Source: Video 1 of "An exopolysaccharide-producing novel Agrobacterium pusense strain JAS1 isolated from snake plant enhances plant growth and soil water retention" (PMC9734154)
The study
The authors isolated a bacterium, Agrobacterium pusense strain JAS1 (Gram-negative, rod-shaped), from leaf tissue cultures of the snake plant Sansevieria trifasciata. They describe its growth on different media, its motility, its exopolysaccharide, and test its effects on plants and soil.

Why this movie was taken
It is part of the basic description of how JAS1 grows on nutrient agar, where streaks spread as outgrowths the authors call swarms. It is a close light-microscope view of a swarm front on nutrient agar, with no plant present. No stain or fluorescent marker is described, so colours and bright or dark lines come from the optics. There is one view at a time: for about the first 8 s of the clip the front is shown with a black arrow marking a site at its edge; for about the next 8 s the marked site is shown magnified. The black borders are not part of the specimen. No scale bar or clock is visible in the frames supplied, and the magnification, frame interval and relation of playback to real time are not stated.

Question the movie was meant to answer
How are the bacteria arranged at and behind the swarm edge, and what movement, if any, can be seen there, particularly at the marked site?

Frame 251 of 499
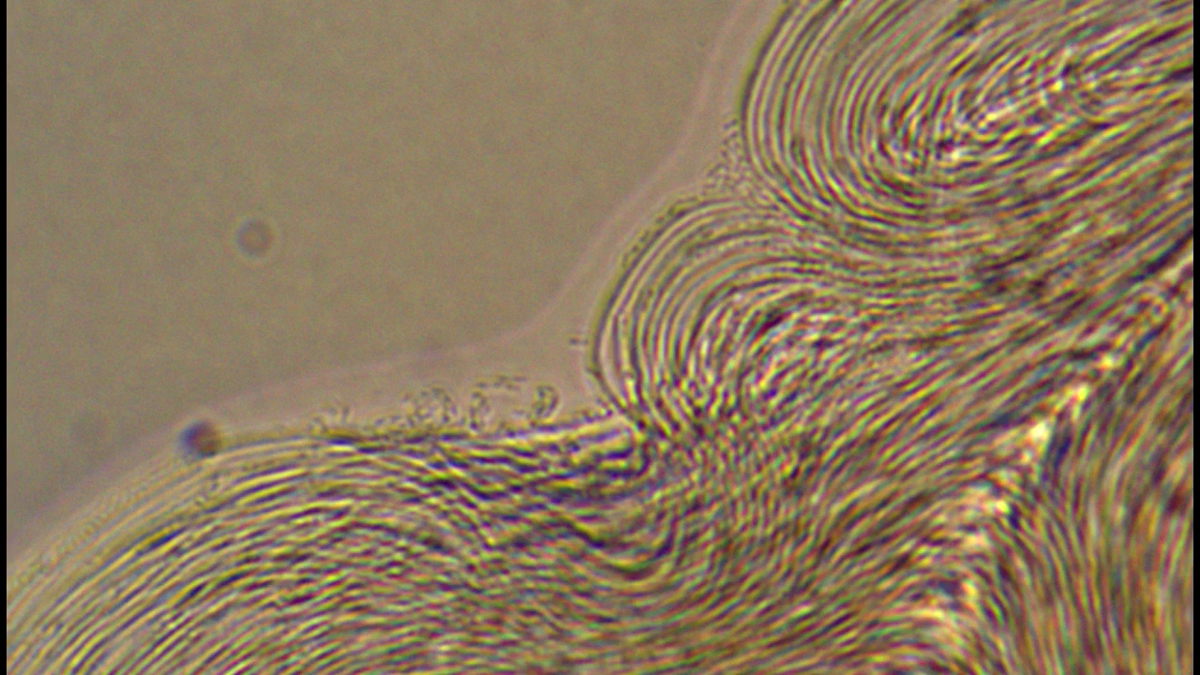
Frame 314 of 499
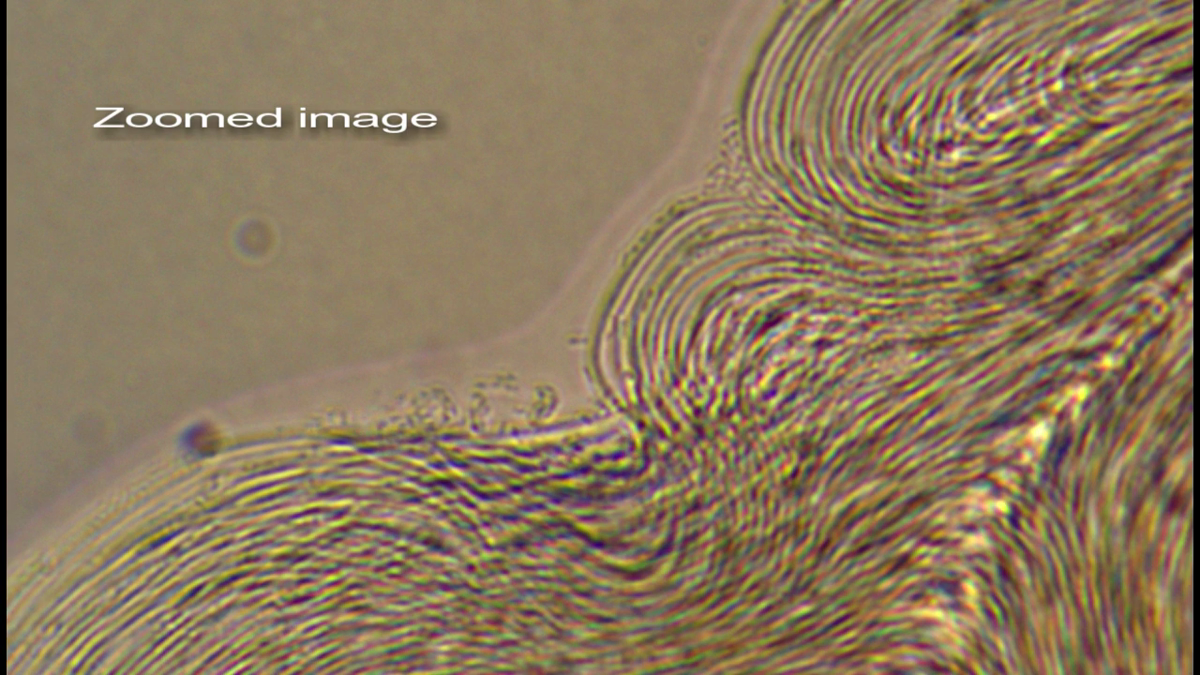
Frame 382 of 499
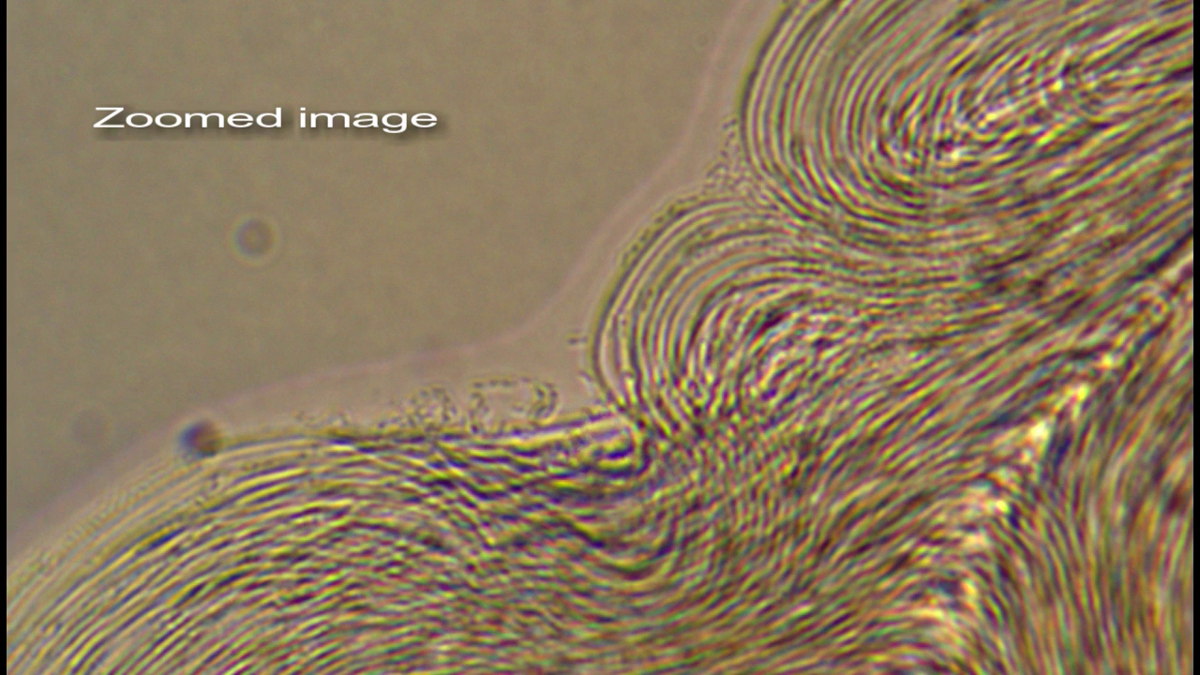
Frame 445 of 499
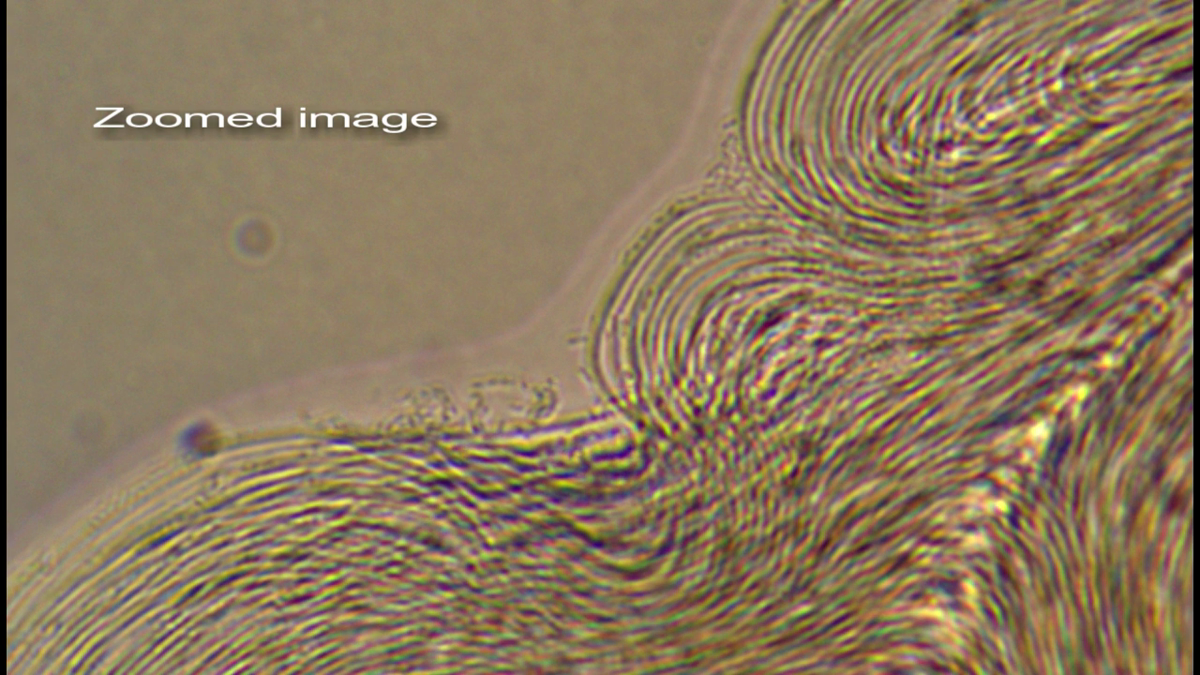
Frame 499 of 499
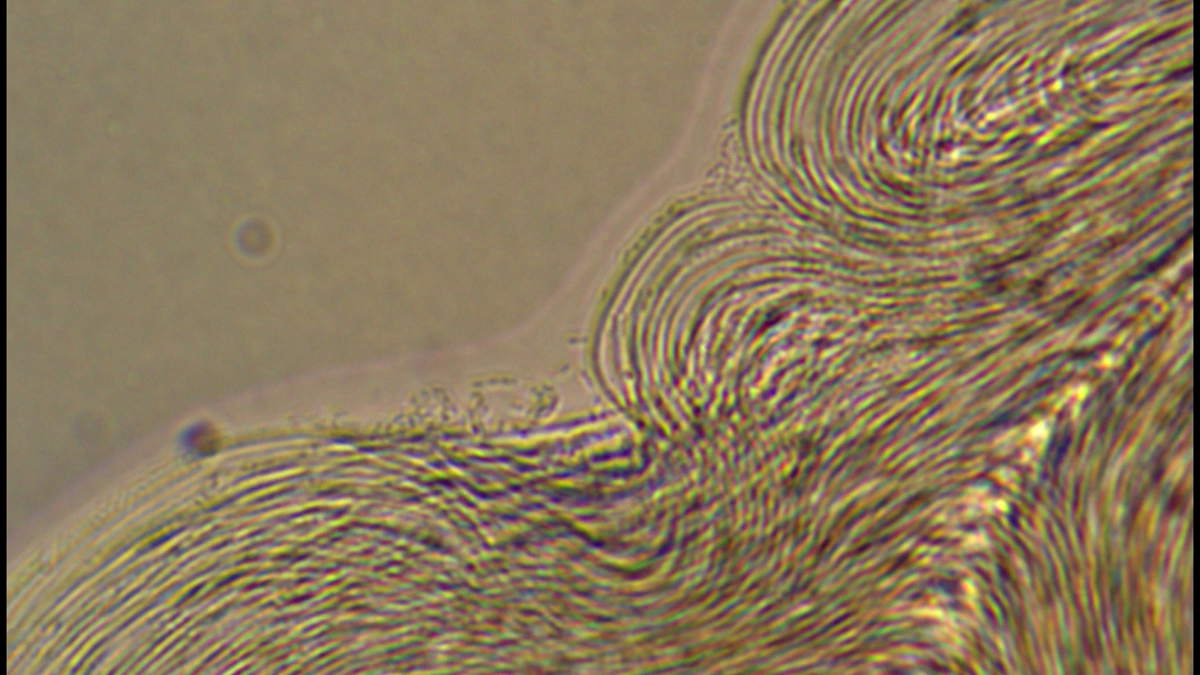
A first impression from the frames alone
An Agrobacterium edge built of long looping strands that run along the margin, with few visible free ends. The frames show long, nearly parallel strands that turn back in closed-looking loops at the colony edge instead of ending there. The strands on the lobes do not visibly move. From established knowledge, this loop architecture is familiar from chain-forming Bacillus colonies, while agrobacteria usually separate after division and grow from one pole. My inference is that JAS1 either stays chained on this medium or files separate rods end to end strongly enough, perhaps with exopolysaccharide, to act like elastic filaments. If so, spreading could come from growth and buckling rather than from flagellar swarming. The background does not explain this arrangement, and single cells are not resolved within the strands.

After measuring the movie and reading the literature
Looping threads at a supposed Agrobacterium colony edge
In the one colony edge filmed, long and nearly still threads bend back in loops while short loose rods move in a notch beside them; the pictures suggest linked chains of cells, but do not show the joints or whose cells they are.

The decisive tests are missing: no septa, growth, or identity of the threads can be read from these files. What follows is a pattern seen in one field and an inference from it.

A swarm is usually a moving crowd of separate swimming cells. This edge looks different. In three lobes, strands run parallel to the rim, 11-13 px apart, and in the two lobes seen whole enough they fold back. Traced strands have median lengths of 128-169 px against about 11 px for a loose rod. Two of three strands examined are nearly gap-free; the third trace failed. A row of loose rods shows clear gaps, though at lower contrast. Perfectly aligned short rods would also look continuous, so this excludes random stagger only.

The rims are nearly still. Change is concentrated in the notch, and also in the core of the small lobe, so the first reader's 'do not visibly move' holds for the rims but not the whole lobe. The zoom is the same clip enlarged.

Video 2, filmed after a needle disturbed a swarm, shows long kinked threads among short rods. Four of five thread segments stay gap-free in at least 31 of 32 frames; the fifth could not be followed. Six of six pairs of neighbouring rods show gaps. Threads are 9.2-11.5 px wide and rods 8.5 px, so one cell across is plausible but two are not excluded. Touching cells would not be resolved, since even long rods show a mid-dip of only 4-18%. Linked filaments are favoured, at about 70%. That these are the strands of Video 1 is supported by Fig. 2l, where a ribbon separates into threads, but is inferred.

Bacillus subtilis is the nearest precedent: chains form loops that push the edge outward without flagella, and growing chains buckle. Growth and buckling here are by analogy.

Identity is open. The paper describes swarming by Agrobacterium and, in the passages searched, does not discuss chains. Its micrograph shows short rods, as published for A. tumefaciens, and Fig. 2f shows two growth forms side by side. Against a contaminant stand single-colony handling, the Gram-negative record, vancomycin resistance and sequences. Neither side is tied to cells from this front.

The observation stands for this field; linked filaments are likely; assignment to Agrobacterium is not established. A Gram stain, membrane dye and sequencing of picked threads would decide it.

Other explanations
1. JAS1 itself forms the filaments (about 30%). For: the isolate was repeatedly raised from single colonies, called a pure culture, recorded as Gram-negative and sequenced at 16S, recA and atpD. Against: SEM shows short rods without chains, though on EPS material rather than this edge; wild-type A. tumefaciens is a short rod; no thread is seen breaking into rods. Needed: stain and sequence of picked threads; not possible here.

2. Chain-forming companion, contaminant or misassigned culture (about 40%). For: looped architecture matches B. subtilis; granular and looping growth lie side by side in Fig. 2f; threads and rods coexist without visible intermediates. Against: single-colony handling, Gram reaction, vancomycin 0 mm inhibition and sequences. B. subtilis alone can show single cells with loops, so two forms do not prove two species.

3. Separate rods filed end to end, or held by exopolysaccharide (about 20%). For: aligned synthetic rods look continuous; touching cells are not resolvable; JAS1 makes abundant EPS, reported on MSA. Against: separated, kinked threads in Video 2.

4. Other, such as fungal or actinomycete hyphae, or collective swimming flow (about 10% together). Branching threads in Fig. 2g-h fit hyphae or false branching. Still rims speak against flow during this short clip, not over hours. Optical fringes may add a line or two at the rim but not the separated threads.

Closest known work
Nearest: PMC4403855 (opened, passages), B. subtilis 'van Gogh bundles': aligned cell chains make filamentous loops at the colony edge that push outward without flagella, with single cells nearby. Same: looped edge plus single cells. Differs: known organism, time-lapse, mutants.
PMC6533293 (opened, passages): chaining B. subtilis, buckling, edge instability, multilayered circles, kink bands; growth is filmed.
PMC3855686 (opened, passages): B. mycoides rhizoid filaments on agar, resembling Fig. 2g-h.
PMC3577659 (opened, passages): wild-type A. tumefaciens are short rods; some division-control mutants are elongated and branched.
PMC3418255, PMC4381460 (not opened; abstract openings): Sinorhizobium surface spreading.
Left as new: only the attribution of such an edge to an Agrobacterium, which is untested. No such case appeared in eight searches of open titles and abstracts.

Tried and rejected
First width measurement missed one of five segments (0 px) and was redone with centred tracing. An impression that threads were two to three rod widths was not upheld. Block matching missed rod motion visible in the notch; no speeds given. Trace length alone rejected as proof of continuity. Zoom as a second recording rejected. A first frame-by-frame thread test crashed after two segments; rerun on five, one failed. Scale labels are blurred in the supplied figure and were not used. Swimming in Video 2 was not tracked.

